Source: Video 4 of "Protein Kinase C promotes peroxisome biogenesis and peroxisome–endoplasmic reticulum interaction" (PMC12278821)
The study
The authors screen kinase inhibitors for effects on peroxisome abundance in cultured human cells, then test what Protein Kinase C (PKC) does to peroxisomes and to their relationship with the endoplasmic reticulum (ER).

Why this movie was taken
It is one of three movies (Videos 4, 5 and 6) of cells given a PKC inhibitor, to be compared with three control movies (Videos 1, 2 and 3). Live human U2OS cells were treated with Go6983, 1 µM for 24 h according to the caption, and filmed by confocal microscopy. Red is overexpressed ER-mCherry, marking the ER; green is overexpressed GFP-SKL, marking peroxisomes. Single merged panel. Frames were collected one per 2 s and are displayed at three frames per second; the file has 55 frames, of which only about 15 are distinct, so many are repeats. No clock is printed. Scale bar 5 µm.

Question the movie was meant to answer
In a cell treated with a PKC inhibitor, where are the peroxisomes relative to the ER, and how, if at all, do they move over time?

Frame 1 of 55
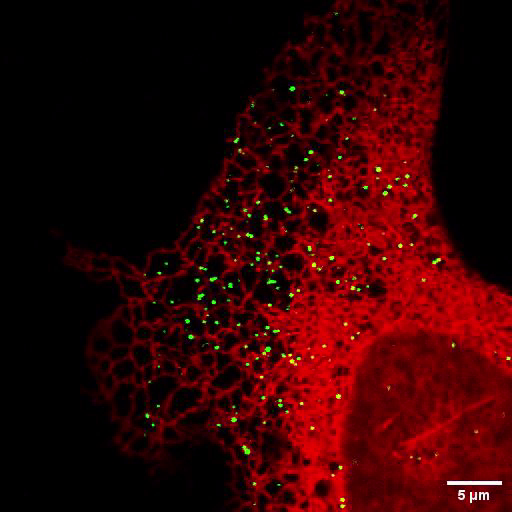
This U2OS cell carries two organelles that work closely together. The ER, marked by ER-mCherry, is one continuous membrane network: it is densely packed around the nucleus and opens into tubules joined at three-way junctions toward the cell edge. Peroxisomes, which oxidise fatty acids and handle hydrogen peroxide, import GFP-SKL from the cytosol through the receptor PEX5, so each bright punctum is an import-competent organelle. In other work, peroxisomal ACBD5 binds ER-resident VAPB, tethering the membranes for lipid exchange and limiting peroxisome movement; most peroxisomes jiggle locally while a few run along microtubules. The experiment asks whether inhibiting PKC with Go6983 changes that association or motion.

After 24 h of drug, the cell still holds a well-connected ER and many separate peroxisomes, mostly small and round, with a few elongated or paired. They are scattered through the cytoplasm, many among the peripheral tubules but few in the outermost ER lobes. Many lie on or beside tubules or at the rims of mesh openings, while some seem to sit within the openings. In the dense perinuclear ER, overlap is almost unavoidable and cannot prove tethering. One frame reveals neither motion nor, without the control, a drug effect.

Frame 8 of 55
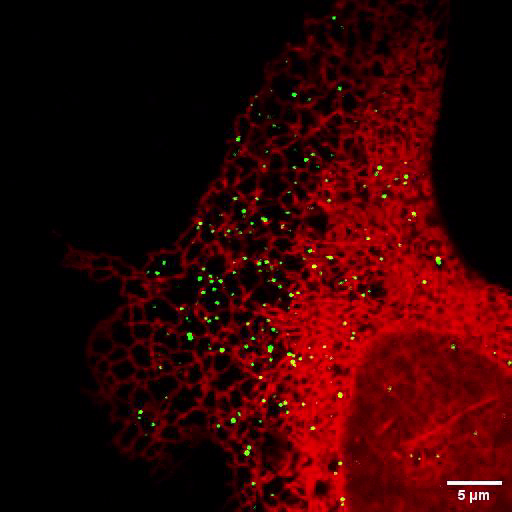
Over a single recorded step of about 2 s, the peripheral ER remodels while most peroxisomes stay in their neighbourhoods. Tubules have shifted and rejoined, so some large mesh openings in the outer lobe are now subdivided, whereas the dense perinuclear ER keeps its outline. In other cells, motors and growing microtubules pull tubules out, and atlastin fuses them.

Peroxisomes beside the nucleus barely move, consistent with tethering or with crowding by dense membrane. Peripheral ones vary: in the lower lobe, one has moved roughly 0.7 µm while its neighbour held its place, so drift of the whole cell cannot explain it. The elongated peroxisome pair near the cell's concave edge appears to have turned or become more compact. In the crowded mid-periphery the pattern has rearranged, but identities are too uncertain to call long-range transport, and some puncta may have left the focal plane. Many peroxisomes still lie against tubules, but in so fine a mesh almost any point does, so this proximity says little about association and nothing about tethering under PKC inhibition.

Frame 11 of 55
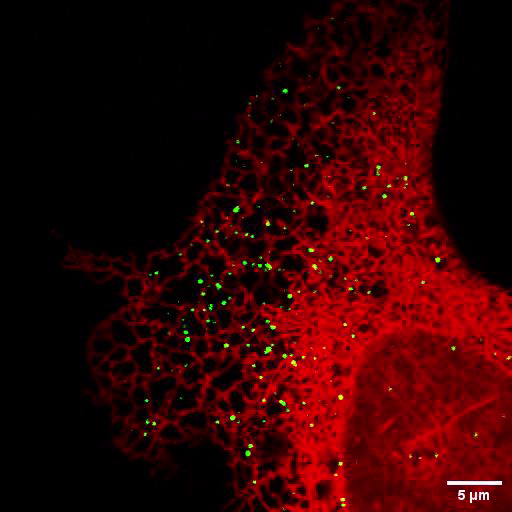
Within what is probably one recorded step of about 2 s, the cell again rearranges its peripheral ER, and its peroxisomes split into nearly stationary and displaced ones. Those over the nucleus and in the dense ER beside it hold position, so whole-cell drift is negligible. Farther out, a bright peroxisome in the upper periphery appears to have shifted about 0.9 µm while its neighbour stayed put. If these are the same organelle, that is near 0.5 µm/s, within the range reported for microtubule motors, but one step cannot separate directed transport from being carried along by a moving tubule.

The pair near the lower edge has drawn slightly apart, and a bright peroxisome in the left periphery now has a distinct companion. Fission is possible, but a nearby organelle moving in is equally plausible. The long straight ER tubule in the upper cell is no longer distinguishable, so it has retracted, bent or left focus. Most peroxisomes still lie near tubules.

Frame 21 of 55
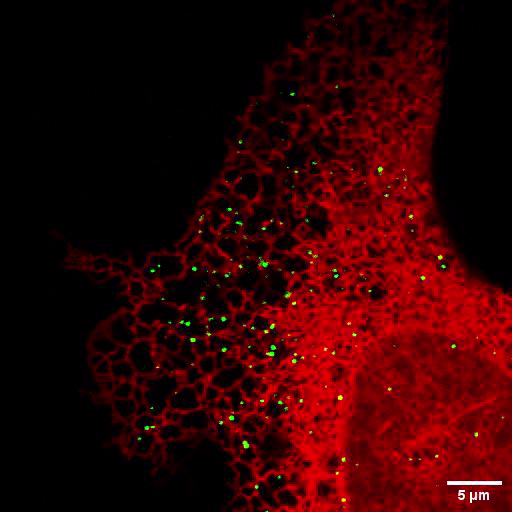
Over two recorded steps (about 4 s), peroxisomes near the cell edge keep meeting and parting while those over and beside the nucleus stay almost fixed, extending the earlier split between stationary and mobile organelles. In the mid-periphery, a short row of peroxisomes gathers into a compact cluster, which then shifts by about 0.7 µm and stays compact. The pair near the lower edge, which had drawn apart, is close together again; such reversibility favours transient contact over fission. At the concave edge, one punctum is now two, about 0.8 µm apart, but a neighbour entering the focal plane would look the same.

The upper peripheral peroxisome moves back about 0.6 µm and then 0.3 µm, ending only about 0.2 µm from where it stood before its last jump. It is wandering within a small area, as a tethered organelle or one tugged by moving tubules would, rather than being transported. ER tubules meanwhile reshape the outer openings as the perinuclear network holds. Peroxisomes still lie among these tubules, but contact itself is unresolved and any PKC effect needs the control.

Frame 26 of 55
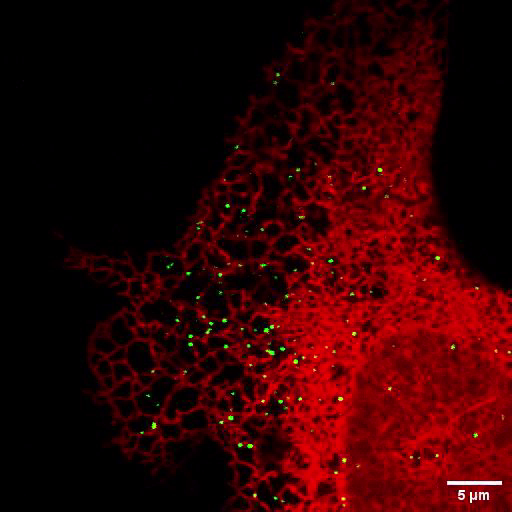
Peroxisomes in the cell periphery again change partners while those over and beside the nucleus keep their places, so the two-population behaviour holds over one more recorded step (about 2 s). The lower-edge pair has separated once more, to about 0.9 µm, adding support for repeated transient contact over fission. At the concave edge the pair is down to one visible peroxisome; its companion has merged with it, moved off or left the focal plane. The compact mid-periphery cluster breaks up: what remains carries about a third of its GFP-SKL signal, and no equally bright peroxisomes appear beside it, so some members have probably left focus.

Near the upper margin, the bright peroxisome is gone from its previous position and two puncta lie about 2 µm away and closer to the edge. If one is the same organelle, it made an outward run at about 1 µm/s, plausibly by kinesin on a microtubule. Yet faint puncta had already appeared close to this margin, so peroxisomes resident there and coming into focus explain the change as well. ER tubules bend and reconnect nearby, while the perinuclear network holds. Movement clearly persists in this PKC-inhibited cell; closeness to the ER, in so fine a mesh, cannot be read as association.

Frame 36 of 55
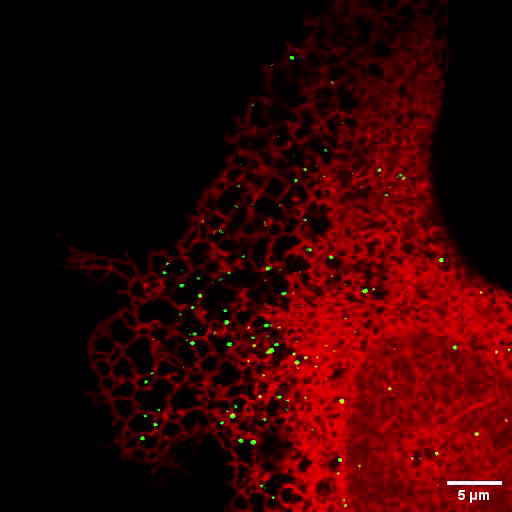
A peroxisome near the upper margin either travels along the cell edge or is replaced by another; it is not carried farther outward. Over two recorded steps (about 4 s), the brighter of the two puncta disappears and a dim one lies about 2 µm away, at the same distance from the edge (about 1.6 µm); this one then brightens while moving only about 0.4 µm. A run along the margin would need about 1 µm/s, within motor range, but the dimming and brightening suggest peroxisomes passing through focus, so the link between frames is weak.

The concave-edge peroxisome doubles again, about 0.8 µm apart, and becomes single once more; recurrence suggests a companion that repeatedly approaches or leaves focus. The lower-edge pair parts slowly to about 1.1 µm. In the lower lobe, peroxisomes regroup as ER tubules redivide the openings.

Over the nucleus, and in the bright cluster where tubules give way to dense ER, peroxisomes keep their places. Some puncta elsewhere in the dense ER appear or vanish, but ER texture over the nucleus is growing stronger as the focal plane shifts, so this need not mean that they moved.

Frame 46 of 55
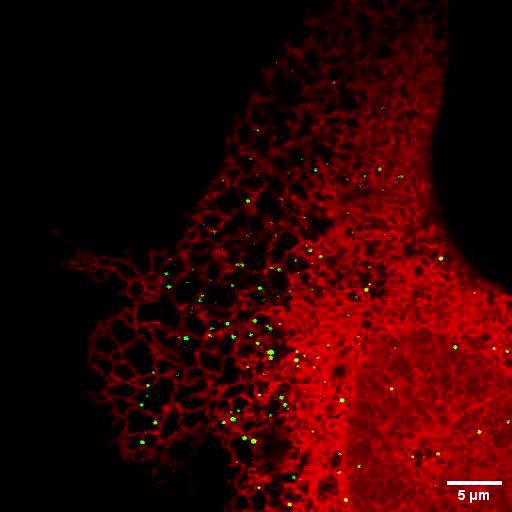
The punctum at the upper margin dims and fades over two recorded steps (about 4 s): it lies roughly 1 µm farther in, less bright, and then only a faint punctum remains about 1 µm from there, close to the edge. Nothing here shows stable capture, and a peroxisome wandering in and out of focus fits as well as renewed movement.

Farther down that periphery, a bright peroxisome appears within a large ER opening, about 0.7 µm from a dim punctum seen before, and then shifts about 0.5 µm to the tubule junction at the opening's rim. It is probably the same organelle rising into focus and meeting the ER there. The lower-edge pair closes to about 0.8 µm, again favouring reversible association over completed fission. At the edge of the dense ER, a tight doublet gives way to two puncta about 1.4 µm apart; fission or separating neighbours would look alike.

The bright cluster beside them barely moves, nor do the peroxisomes over the nucleus, while lower-lobe tubules redivide the openings. Local retention and mobility thus coexist under PKC inhibition, but whether either has changed requires the controls.

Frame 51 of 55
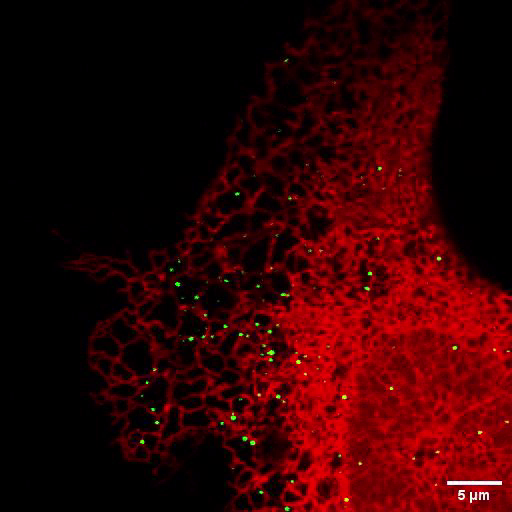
A group of peripheral peroxisomes appears to move together over one recorded step (about 2 s). Three near the base of the pointed protrusion shift inward by roughly 0.6 to 0.8 µm, while the lower-edge pair holds its spacing at about 0.8 µm. Shared local motion would fit neighbours pulled by one tubule or microtubule bundle. However, the surrounding ER mesh as a whole shifts by less than 0.1 µm, and a nearby peroxisome does not join them, so they are not simply carried by a moving network; I am also matching them by position, and one of the three was very faint before.

The bright peroxisome at the rim of the upper ER opening moves about 1.2 µm back into the opening and toward the cell edge, so its meeting with the tubule junction was brief. At the upper margin a punctum is bright again roughly 1 µm from the faint one, which favours passage through focus over release. In the dense ER, a second peroxisome brightens beside a stationary one.

The bright cluster at the edge of the dense ER and the peroxisomes over the nucleus barely move. Peripheral tubules still reconnect among the peroxisomes, whose closeness to the ER remains what a fine mesh would give anyway.

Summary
This U2OS cell's ER is one continuous network, and its peroxisomes, marked by imported GFP-SKL, are spread through it. In other cells, ER tethers restrain peroxisomes [PMC5294785], while tubule movements and microtubule motors displace them. The movie spans about 20 s (11 samples, 2 s apart), starting after 24 h of Go6983.

Throughout, peripheral tubules bend, reconnect and redivide their openings, while the perinuclear network keeps its form. Peroxisomes over the nucleus, and the bright cluster at the edge of the dense ER, barely move. Peripheral ones mostly shift by a few tenths of a micrometre between samples, sometimes by 1 µm or more. The lower-edge pair is compact at the start, about 0.7 to 0.8 µm apart at 4 to 6 s, together again at 8 s, 1.1 µm apart near 14 s and 0.8 µm at 20 s. An upper peroxisome wanders within about 1 µm for 8 s and then vanishes as two puncta appear nearer the margin. This may be an outward run, but faint puncta had already been seen there.

Visible peroxisomes fall from about 180 to 100, mostly in the upper cell, while those over the nucleus persist or brighten and ER texture grows over the nucleus. Focal drift therefore probably explains many disappearances better than bleaching or transport.

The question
The movie answers partly. Peroxisomes are spread through dense and peripheral ER alike, most on or near a tubule and some within openings. Yet around peripheral peroxisomes the ER covers no more area than around random points nearby (39% against 38%), so proximity here is what a fine mesh gives by chance. Motion is mixed: from one sample to the next the nearest peroxisome lies a median of about 0.2 µm away in dense ER but 0.45 µm in the periphery.

The control in Video 3 gives similar values (0.2 and 0.46 µm), so this split is not specific to PKC inhibition; a second treated cell (Video 6) gives 0.13 and 0.29 µm. What differs is placement. In the wide control views (Videos 1 and 3) peroxisomes crowd into the dense ER, with under a fifth in the periphery, whereas in Videos 4 and 6 roughly a third to three quarters are peripheral, closer to its share of ER area. Two cells per condition, with different fields of view, make this suggestive only. Contact itself is below confocal resolution.

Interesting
1. The lower-edge peroxisomes stay within about 1.1 µm of each other throughout, even as the pair changes orientation. They may be tethered together, share an ER tubule, or be incompletely divided. The persistence is fairly sure, the cause is not. Fast volumetric imaging with a peroxisomal membrane marker would show any connecting membrane.

2. Some ER openings, including a rounded one in the upper dense ER and another nearer the nucleus, persist while neighbouring tubules move, although the second partly fills by the end; peroxisomes recur at its rim. Another organelle, such as a lipid droplet or endosome, may occupy them. This is a guess; labelling lipid droplets, lysosomes and mitochondria would test it.

3. ER-mCherry marks straight lines across the nucleus, clear early and faint later. They may be nuclear-envelope folds or invaginations, with focal drift explaining the fading. I am moderately confident. Z-stacks with lamin and DNA labels would distinguish these from overlying ER, and control cells would show whether PKC inhibition matters.

